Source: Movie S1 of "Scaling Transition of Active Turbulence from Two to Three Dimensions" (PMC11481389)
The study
The authors seal dense suspensions of swimming Escherichia coli between two parallel walls, vary the chamber height H from 2 to 400 µm, and measure the flows the bacteria generate. The strain is wild-type BW25113 carrying proteorhodopsin, a light-driven proton pump that prolongs swimming. Typical cells are about 3 µm long and 0.8 µm wide and fill about 6% of the volume.

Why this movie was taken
It is the representative example for H = 10 µm (printed in the frames), the thinnest of three filmed examples. Left: bright-field video in the horizontal plane, contrast adjusted, no fluorescent marker. Right: the matching vorticity (local rotation) field in colour with streamlines, from particle image velocimetry. No colour bar is shown, so which colour means which rotation is not stated. Recordings were made at 30 frames per second; the movie plays in real time, with no printed clock. The imaging depth is not stated for this movie. Scale bar 50 µm.

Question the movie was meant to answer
What does the bacterial flow look like in a chamber of this height, and how does it change over time?

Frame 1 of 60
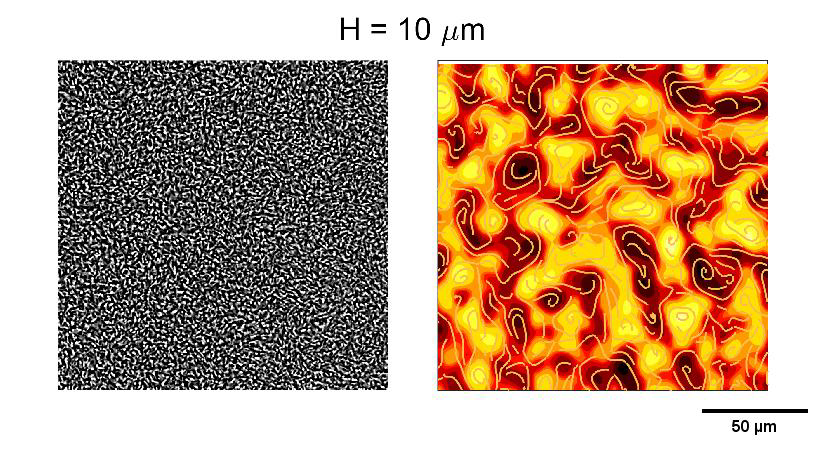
Each E. coli cell swims by spinning a bundle of helical flagella whose rotary motors run on protons flowing back into the cell. In a sealed, crowded chamber, respiration would soon exhaust the oxygen. Light-driven proteorhodopsin pumps protons outward, helping to sustain the proton gradient and so the swimming. As a "pusher", a cell drives fluid out along its long axis and draws it in from the sides. In dense suspensions these flows are known to reorient neighbours and destabilise uniform alignment, producing collective, turbulence-like motion. The experiment asks how nearby walls shape that motion. Here the gap is only about three cell bodies high, so wall friction should damp flow and probably limit how far one cell's influence reaches.

The suspension is already collectively active: cells fill the plane fairly evenly with no obvious clusters or overall alignment, yet their velocity field is divided into many patches of opposite rotation. Most vortices are roughly 10–20 µm across, several cell lengths and comparable to the gap, and some are stretched or merged. No single vortex or direction dominates the field, about 155 µm wide. Some streamlines spiral instead of closing, perhaps from flow between depths or velocimetry error. One frame cannot show how long these vortices last.

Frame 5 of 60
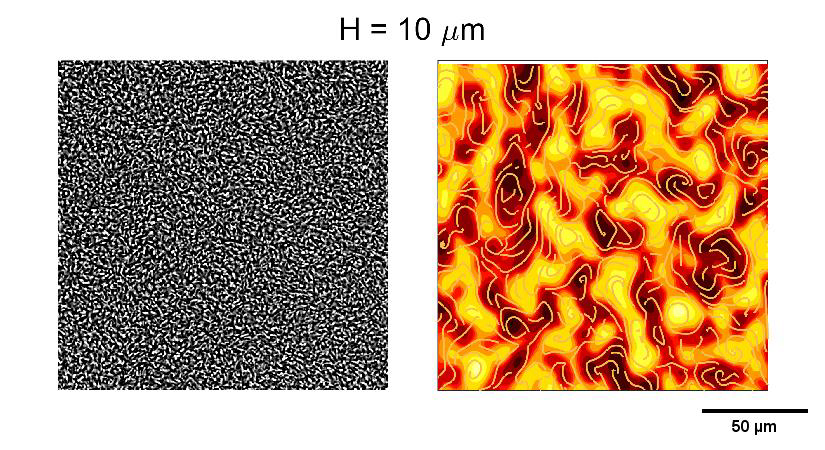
The bacteria keep remodelling their vortices without enlarging them. At this scale viscosity dominates and the fluid has no inertia, so a vortex lasts only while the cells driving it keep a suitable arrangement. As cells swim on and are turned by their neighbours' flow, the pattern must change with them.

Lifetimes already differ. A strong vortex toward the right and an elongated one toward the left stay recognisable throughout, though both deform. Near the centre, a long vortex breaks up, leaving a compact remnant, while neighbouring patches of opposite rotation join into an oblique band. A small spiral vortex appears to the right of centre, and a pair lower down weakens. Faster flicker at patch edges may be velocimetry noise.

Cells remain evenly spread, so the rearrangement probably reflects changing orientations rather than clustering. Vortices stay near 10–20 µm, consistent with wall friction limiting their reach, though this height alone cannot test that.

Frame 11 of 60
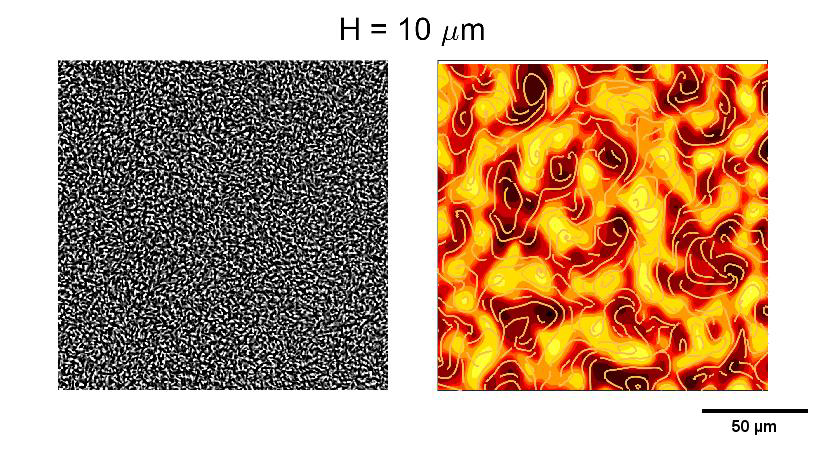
The bacteria are now destroying and rebuilding some vortices entirely, while others survive. Below the centre, the oblique band that formed earlier breaks apart. A compact vortex turning the opposite way replaces part of it, then fades to a small remnant, while the strong round vortex beside the band shrinks and is lost. Known pusher instabilities offer a likely explanation: the flow turns the cells that drive it, so the local forcing can disappear or reverse. Flow changing across the gap, or velocimetry error, could account for some of the quickest changes.

The strong vortex on the right stretches, weakens and broadens again, and the elongated one on the left also persists. The central remnant spreads, rounds up and finally becomes a weaker crescent. A vortex near the upper left strengthens and lasts.

Despite this turnover, the vortices neither merge into one large circulation nor share a common drift, and the cells stay evenly spread. Local driving and wall friction probably remain in balance.

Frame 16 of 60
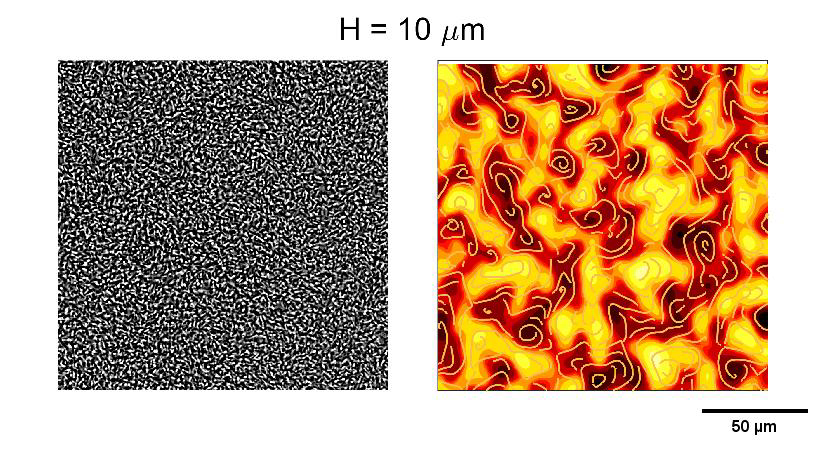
The bacteria let like-rotating vortices touch without joining for good, so the pattern turns over but does not coarsen. Above the centre, two neighbouring vortices of the same sign stay separate almost throughout. The right-hand one strengthens, briefly links to the central crescent below, detaches, and finally splits into two weaker spirals. In two-dimensional inertial turbulence, like-signed vortices tend to merge and grow. Here motion without sustained driving stops almost at once, and wall friction probably prevents build-up at larger scales.

The long-lived left vortex contracts into a compact core, then stretches into an oblique band, while the right one also changes shape but survives. The upper-left vortex that seemed lasting breaks into small pieces by the end. These fates probably reflect how long local groups of cells keep driving flow in compatible directions, though cell orientations are not measured here. Cells remain evenly spread, arguing against clustering as the cause.

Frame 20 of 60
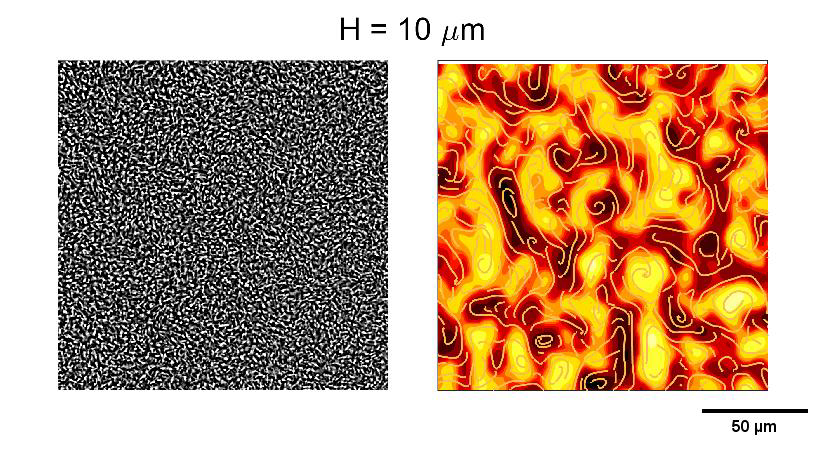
The bacteria have now weakened one of their most durable vortices while sustaining another, so survival so far does not guarantee survival later. The strong right-hand vortex stretches, recovers a dense core with a side lobe, then separates into two pieces and ends as a smaller, weaker patch beside a diffuse band. Its cells probably turned out of the arrangement that drove a single rotation. The left band instead keeps a strong core while its lower end lengthens toward neighbouring patches.

Local driving can also rebuild rotation: the central crescent fragments and weakens, then a compact round vortex appears in about the same place. The like-rotating pair above it joins briefly, separates and relinks weakly, again without growing into a larger swirl. Near the lower edge, two elongated patches of opposite rotation finish side by side; such a pair implies a narrow jet along their shared border.

Cells stay evenly spread and vortex widths hardly change, so turnover continues without coarsening.

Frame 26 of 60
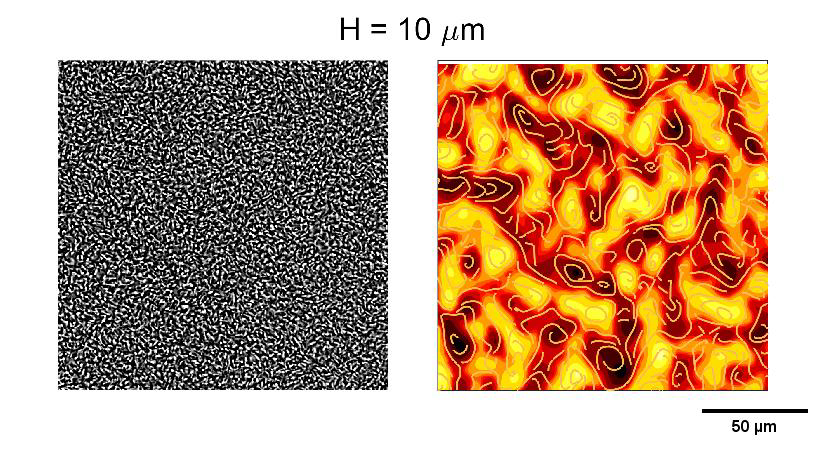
The bacteria have now pulled apart their most durable vortex, with both halves still rotating. The long left band stretches until it runs obliquely from the left side toward the lower centre, then snaps in its middle. One piece contracts and flattens near the left edge; the other becomes a compact vortex below the centre. Cells along the band probably turned out of step, so driving failed in the middle but continued at the ends. Shear from neighbouring vortices could also have stretched it.

The right-hand vortex, which weakened while splitting but never lost its rotation, regains a strong core, then elongates and reshapes, so that dip was modest and reversible. The rebuilt central vortex shrinks to a weak remnant, while an opposite one strengthens beside it. A new vortex toward the upper left lengthens into a band. The narrow pair near the lower edge loses its side-by-side form, so the jet it implied was brief.

Splitting offsets joining, which helps explain why vortex size hardly changes while cells stay evenly spread.

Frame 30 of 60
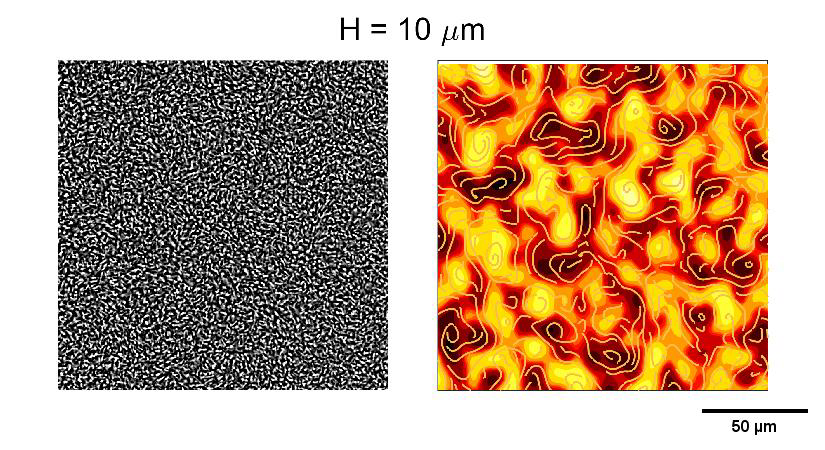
The bacteria now turn several stretched bands back into compact vortices, and both senses of rotation behave alike. The upper-left band stays oblique and broad at first, then gains a core and shortens. Left of centre, an opposite-rotating band lengthens and then breaks into separate patches. A long patch is probably unstable because pushers along it are turned out of step, leaving rotation only where cells still drive together.

The opposite vortex beside the former central remnant changes from angular to round to oblique and back, but stays strong in place. Both halves of the old left band also survive, the one below centre after a diffuse spell.

Near a wall, single E. coli are known to swim in circles, with opposite senses at facing walls when viewed from one side. Neither sense dominates here, which fits collective driving, though the unstated imaging depth prevents a test. Vortex size still does not grow.

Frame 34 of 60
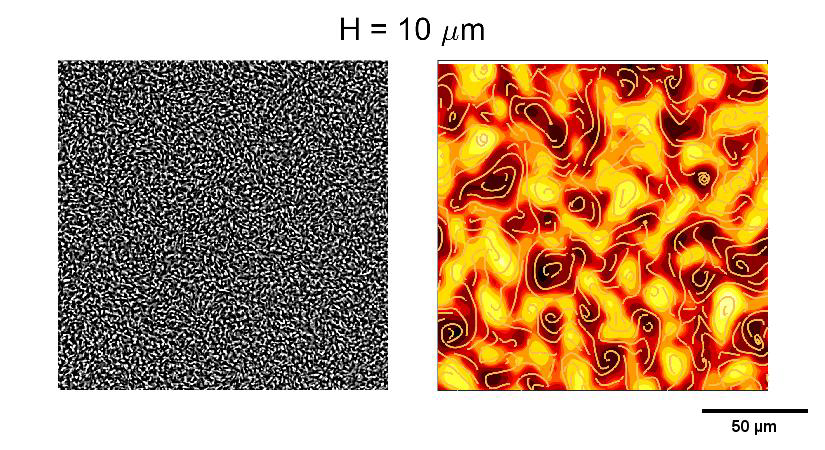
The bacteria join two like-rotating vortices without building a stronger one, which shows most clearly how this system resists coarsening. The vortex just right of centre that had held its place links with the patch above it into a tall column, keeping its core at the lower end. A small pocket of opposite rotation then opens inside, and the joined region ends broad and diffuse with only a weak core. Probably the cells there fell out of alignment, leaving no common drive. Close walls are known to make a swimmer's flow fade faster with distance, so separate groups would have trouble sustaining one wide swirl.

Rotation is meanwhile concentrated elsewhere. A thin strip near the centre rounds into a compact vortex that lasts, and the vortex to its lower left stretches into two linked cores before regaining one strong core. The elongated vortex above them rounds up, then divides into two oblique strips.

Cells remain evenly spread and typical vortex widths are unchanged.

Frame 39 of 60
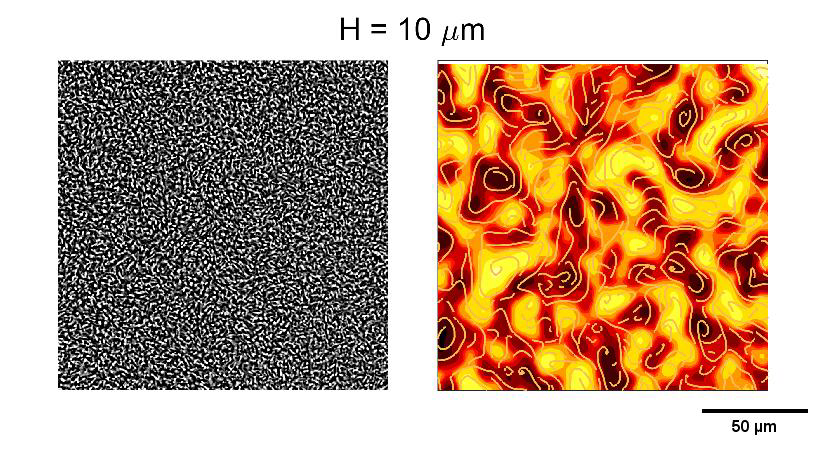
The bacteria keep vortices of very different size turning side by side, so a small vortex is not bound to disappear first. The strong vortex below and left of centre flattens, loosens, then rebuilds a round core and reaches sideways toward like-rotating patches. By the end its single loop has given way to two small spirals, yet rotation stays strong at the end nearer the centre, while opposite rotation broadens beside it. A much smaller vortex right of centre stays within about 5 µm of one place throughout, though its shape changes. Survival probably depends on whether a local group of cells keeps its swimming directions compatible; linking may bring in cells with mismatched directions.

The oblique vortex on the left contracts into a compact core and holds. Above it, toward the top, patches link into a long curved band that soon breaks into weak pieces, another failed enlargement. Near the centre, a narrow upright strip of rotation is present by the end.

Cells remain evenly spread and typical vortex widths have not grown, so the flow still looks like steady turnover, although velocimetry error could exaggerate the fastest changes.

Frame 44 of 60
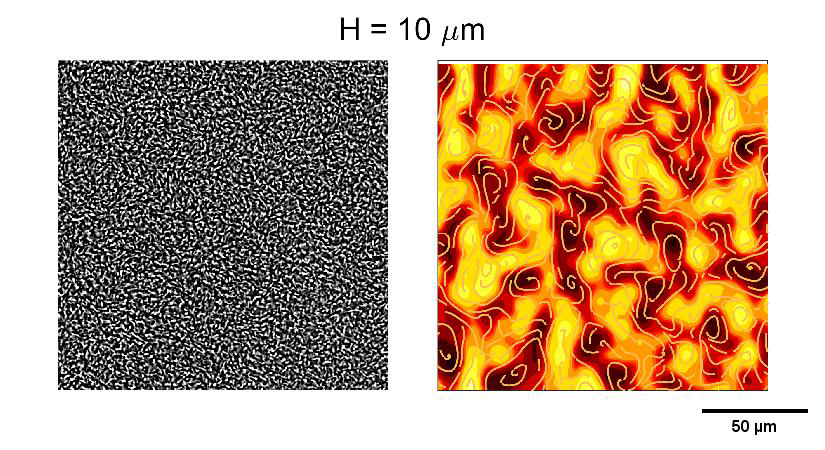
The bacteria gather rotation near the top where it had been weak, while the vortex below and left of centre carries on without a break. Near the top, the weak pieces of the broken band collect into a broad patch and then a compact vortex that lasts to the end. Cells there probably turned back into compatible directions, since they remain evenly spread and show no sign of clustering. Below and left of centre, the two small spirals give way to one tight core almost at once, so the earlier loosening changed the outline more than the rotation. That vortex then stretches upright and gives up its single centre.

Other compact vortices stretch again. The left vortex widens, flattens and ends as an upright strip. The narrow central strip gains a core, tilts and finally joins an oblique band leading to another vortex just right of centre, which keeps its own core. The smaller vortex farther right, which had held its place, weakens at the end. These links resemble contacts between separately driven groups rather than one larger swirl, in keeping with the unchanged typical widths.

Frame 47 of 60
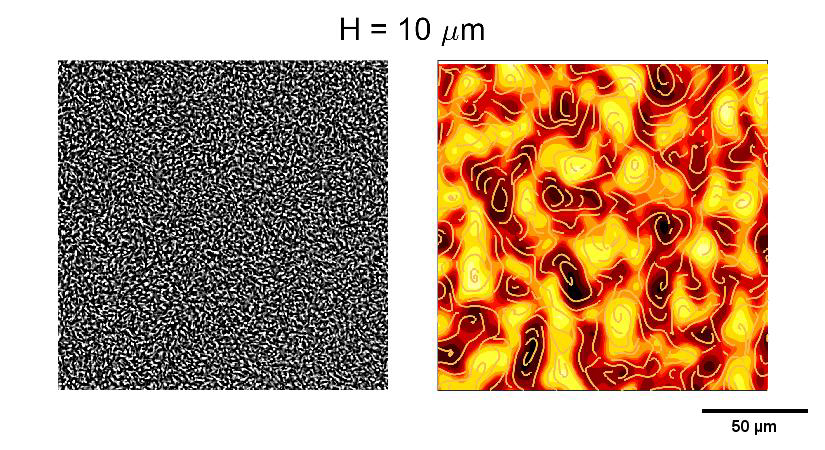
The bacteria briefly wrap one vortex in opposite rotation, then divide that long surround into compact vortices. The oblique band and its neighbours join into a continuous strip around three sides of the central vortex. This is by far the longest connected region nearby, yet it soon opens below. Each arm then separates into two cores, with the lower left one becoming especially strong. The enclosed vortex stays in place but becomes two-lobed and finally more diffuse.

A surround like this fits flow that falls off steeply outside a vortex, as wall friction would favour, because shear at its edge then carries the opposite rotation. The strip probably broke because cells along it kept driving flow only in separate groups. Below it, the loose central patch tightens into a round vortex that lasts, and a band near the lower edge contracts into a strong upright core.

Connected length thus changes quickly while vortex width hardly does, and cells remain evenly spread.

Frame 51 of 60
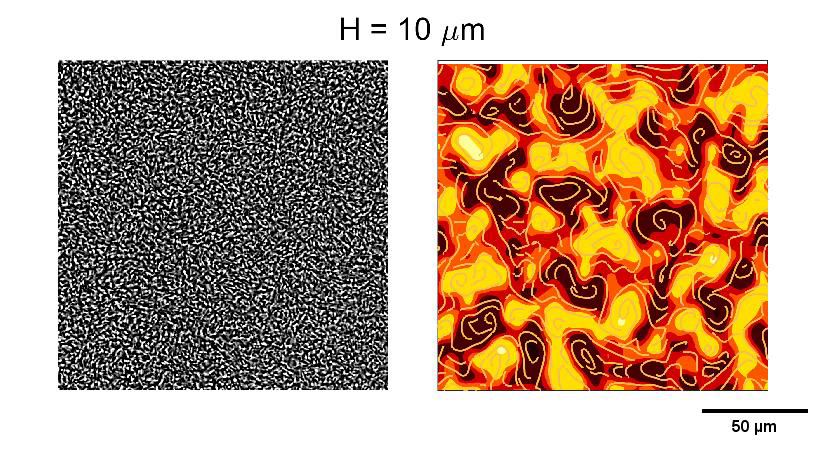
The bacteria keep several vortices in place although their shapes change repeatedly, so over these few frames a vortex's outline is less durable than the rotation inside it. The vortex right of centre loses its compact core, opens into an arch and a weak irregular patch, then winds up again as a broad spiral in nearly the same spot. The strong vortex at the lower left of the former surround splits, rejoins and ends as a bent crescent. The central vortex they flanked tightens again, then elongates and becomes lobed. Neighbouring cells may have fallen out of compatible directions and regained them. However, roughly 15% of the variation in each vorticity map is not shared even with the next frame, so such brief changes could equally be velocimetry error or flow from another depth.

Near the top, by contrast, a strong vortex stretches into a curved band that ends in separate pieces, while a like-rotating vortex to its left stays coherent.

The vorticity shading is coarser at the end, so apparent strength there cannot be compared with earlier. Cells remain evenly spread, and most vortices are no wider.

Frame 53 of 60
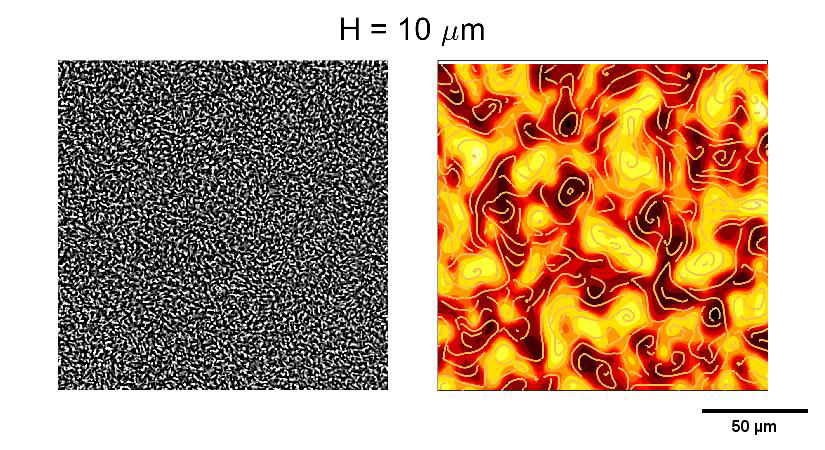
The bacteria reshape neighbouring vortices in different ways over two frames, compatible with each being driven by its own local group of cells, though velocimetry error can contribute to changes this quick. Above and left of centre, a flattened vortex contracts and finishes round, with streamlines circling one core. The lobed central vortex beside it, rotating the opposite way, draws in its lobes and then lengthens into an oblique band. Below that, the bent crescent shrinks to a small spiral that loses its clear outline but goes on rotating, so its cells still drive flow together. The vortex right of centre narrows but regains a core in nearly the same place, extending its long survival.

Like-rotating patches above and right of centre remain linked as a tall column, which is longer but hardly wider than other vortices. Finer vorticity shading has returned, so strength cannot be compared with the previous frame, but the shapes can. Cells stay evenly spread, and turnover continues without coarsening.

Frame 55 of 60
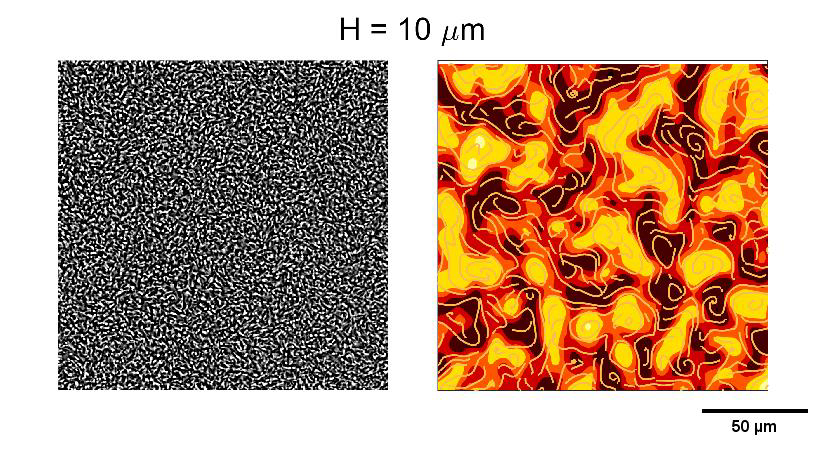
The bacteria bend their longest connected region of rotation while splitting another, again adding length or number rather than width. Above and right of centre, the tall column curves and stretches toward the lower right, and an opposite-rotating spiral gains strength beside the bend. Bending is known to destabilise aligned pushers, so cells along the column probably swung out of line, although flow from neighbouring vortices could also have bent it. Below centre, a broad arched region separates into several compact patches, two with clear round cores partway through.

The round vortex above and left of centre loses its closed streamlines and becomes a small oblique patch, but its rotation stays clearly above its surroundings, so its outline failed rather than its drive. The central band holds a core near its upper end. The opposite vortex to its right stretches toward the lower right and links with the patch beneath, and its core ends about 12 µm lower, more than its own radius. The coarser shading has returned, so final strengths are not comparable. Cells remain evenly spread.

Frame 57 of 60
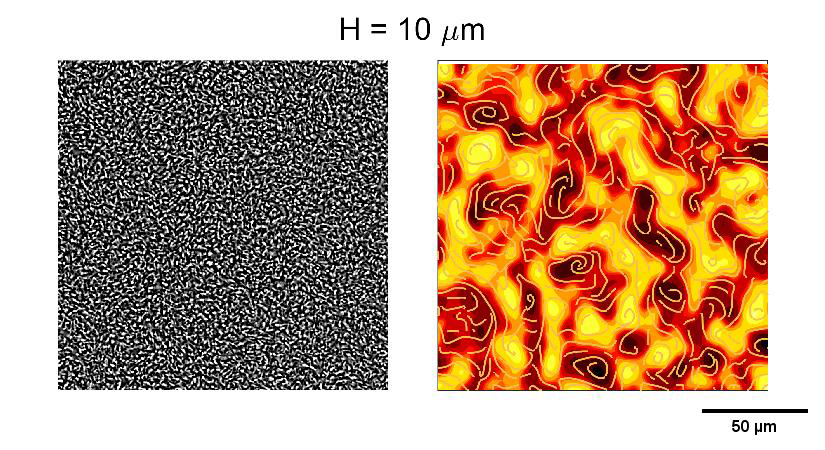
The bacteria keep a vortex turning through a complete change of outline. The small oblique patch above and left of centre closes its streamlines around a core again, then stretches upright. Its rotation stands out throughout, so the cells there probably never stopped driving flow together, and the coarser shading may have exaggerated the loss. Below it, just left of the middle, a loose patch winds into a compact spiral, while the opposite-rotating central band lengthens and then arches over it, its single core replaced by several weaker ones.

The bent column above and right of centre weakens near its top and then reconnects. Inside its bend, two like-rotating vortices form a chain but still keep separate circulations.

Near the lower left edge, one patch becomes unusually broad, about 25 µm, but it is diffuse and coreless, so it is not a stronger large vortex. Cells remain evenly spread.

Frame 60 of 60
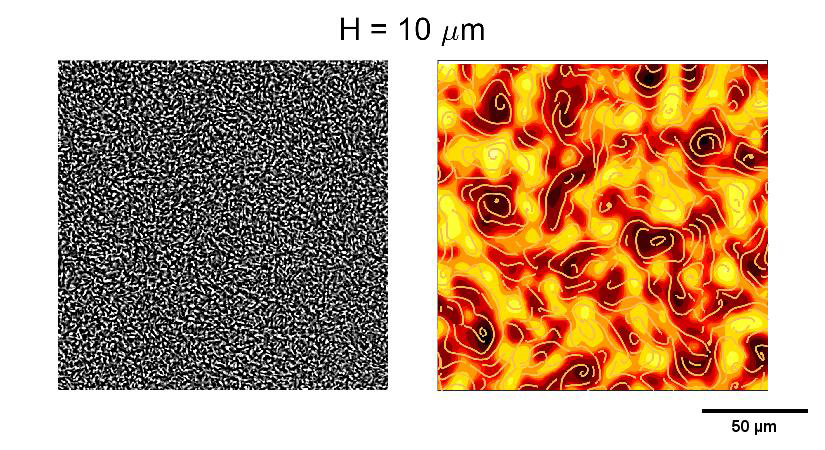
The bacteria end as they began, gathering rotation into compact vortices that stay small. Toward the upper right, two small like-rotating spirals give way to one strong round vortex. The chain inside the bent column likewise contracts to a single core. Like-signed vortices can therefore consolidate here, or one can fade as its neighbour strengthens, but the result is no wider than many others. The bent column breaks apart, the vortex farther left rounds up and holds, and the central spiral loosens into a weak patch. The unusually broad patch at the lower left regains a tight core, so its size was temporary.

Probably cells keep falling into and out of compatible directions while wall friction limits their reach. Throughout the movie, cells stay evenly spread and 10–20 µm vortices turn over without lasting growth or a dominant circulation; the arrangement at one moment is almost unrelated to that 20 frames earlier. Whether the 10 µm gap sets that scale needs the other chamber heights.

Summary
Each E. coli cell is a pusher that stirs the fluid with its flagella, powered by a proton gradient that proteorhodopsin helps maintain. Neighbours' flows and the cells' own swimming probably carry them into and out of compatible arrangements, while friction from the close walls drains momentum; orientations and forces were not measured. Because viscosity dominates, rotation should last only while local cells keep driving it.

There is no clock, so I use frame numbers (60 frames at 30 per second would span about 2 s). At frame 1 the cells already drive many 10–20 µm vortices of both senses. By frame 11 some have been destroyed and rebuilt. The durable left vortex stretches by frame 20 and splits by frame 26. A joined region weakens around frame 34, a long curved band breaks up by frame 39, and a long surround breaks up by frame 47. Several vortices keep their place through changes of outline around frames 51–57. At frame 60 compact vortices remain, with no lasting growth and cells evenly spread.

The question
At 10 µm the bacteria produce a disordered patchwork of small, opposite-rotating vortices that continually stretch, split, link and reform. Vorticity reverses sign about 11 µm from a typical point, and widths do not trend over the movie. The senses are balanced (about 51% of the area clockwise) and shared drift is negligible, so the flow looks statistically steady. Temporary bands and one patch of about 25 µm near frame 57 did not last.

The pattern loses most of its likeness to itself (correlation below 1/e) in 7–8 frames, about a quarter of a second if frames are 1/30 s apart, and nearly all within 20 frames. A few vortices last 20 frames or more. Strengths cannot be compared across shading changes such as frames 51 and 55, and one-frame changes may be velocimetry noise.

This movie alone cannot show that the gap sets vortex size. In the companion movies the reversal distance is about 22 µm at 30 µm height and at least 35 µm at 170 µm, where the field of view limits it. With one film per height, this supports close walls limiting vortex size but does not prove the cause.

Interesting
First, neither rotation sense dominates, although single E. coli circle in a fixed sense near a wall, clockwise above glass in one recent study (PMC13086583). Collective driving may override this chirality, or the two walls may cancel. I am confident of the balance, unsure of the cause. Measuring signed vorticity at several depths, and with one wall removed, would test it.

Second, rotation often seems to return where it faded, as right of centre by frame 51. Yet such returns exceed the expectation from the faded state only within about three frames, as velocimetry noise alone could produce; after longer gaps they are no commoner than expected. The movie therefore gives no sign of a lasting local memory. Strong and wide vortices do survive better (about 80% after five frames, against about 45% of weak or narrow ones). Tracking sparse fluorescent cells' orientations would show whether a local arrangement survives a brief fade.

Third, like-rotating vortices usually separate after touching, yet some consolidate by frame 60 without widening. Vortex width may be limited more strongly than number or length. Confidence is moderate, because joining and separating were judged by eye. Automated tracking of merging and splitting, with light-tuned swimming speed and varied height, could separate the roles of driving and friction.

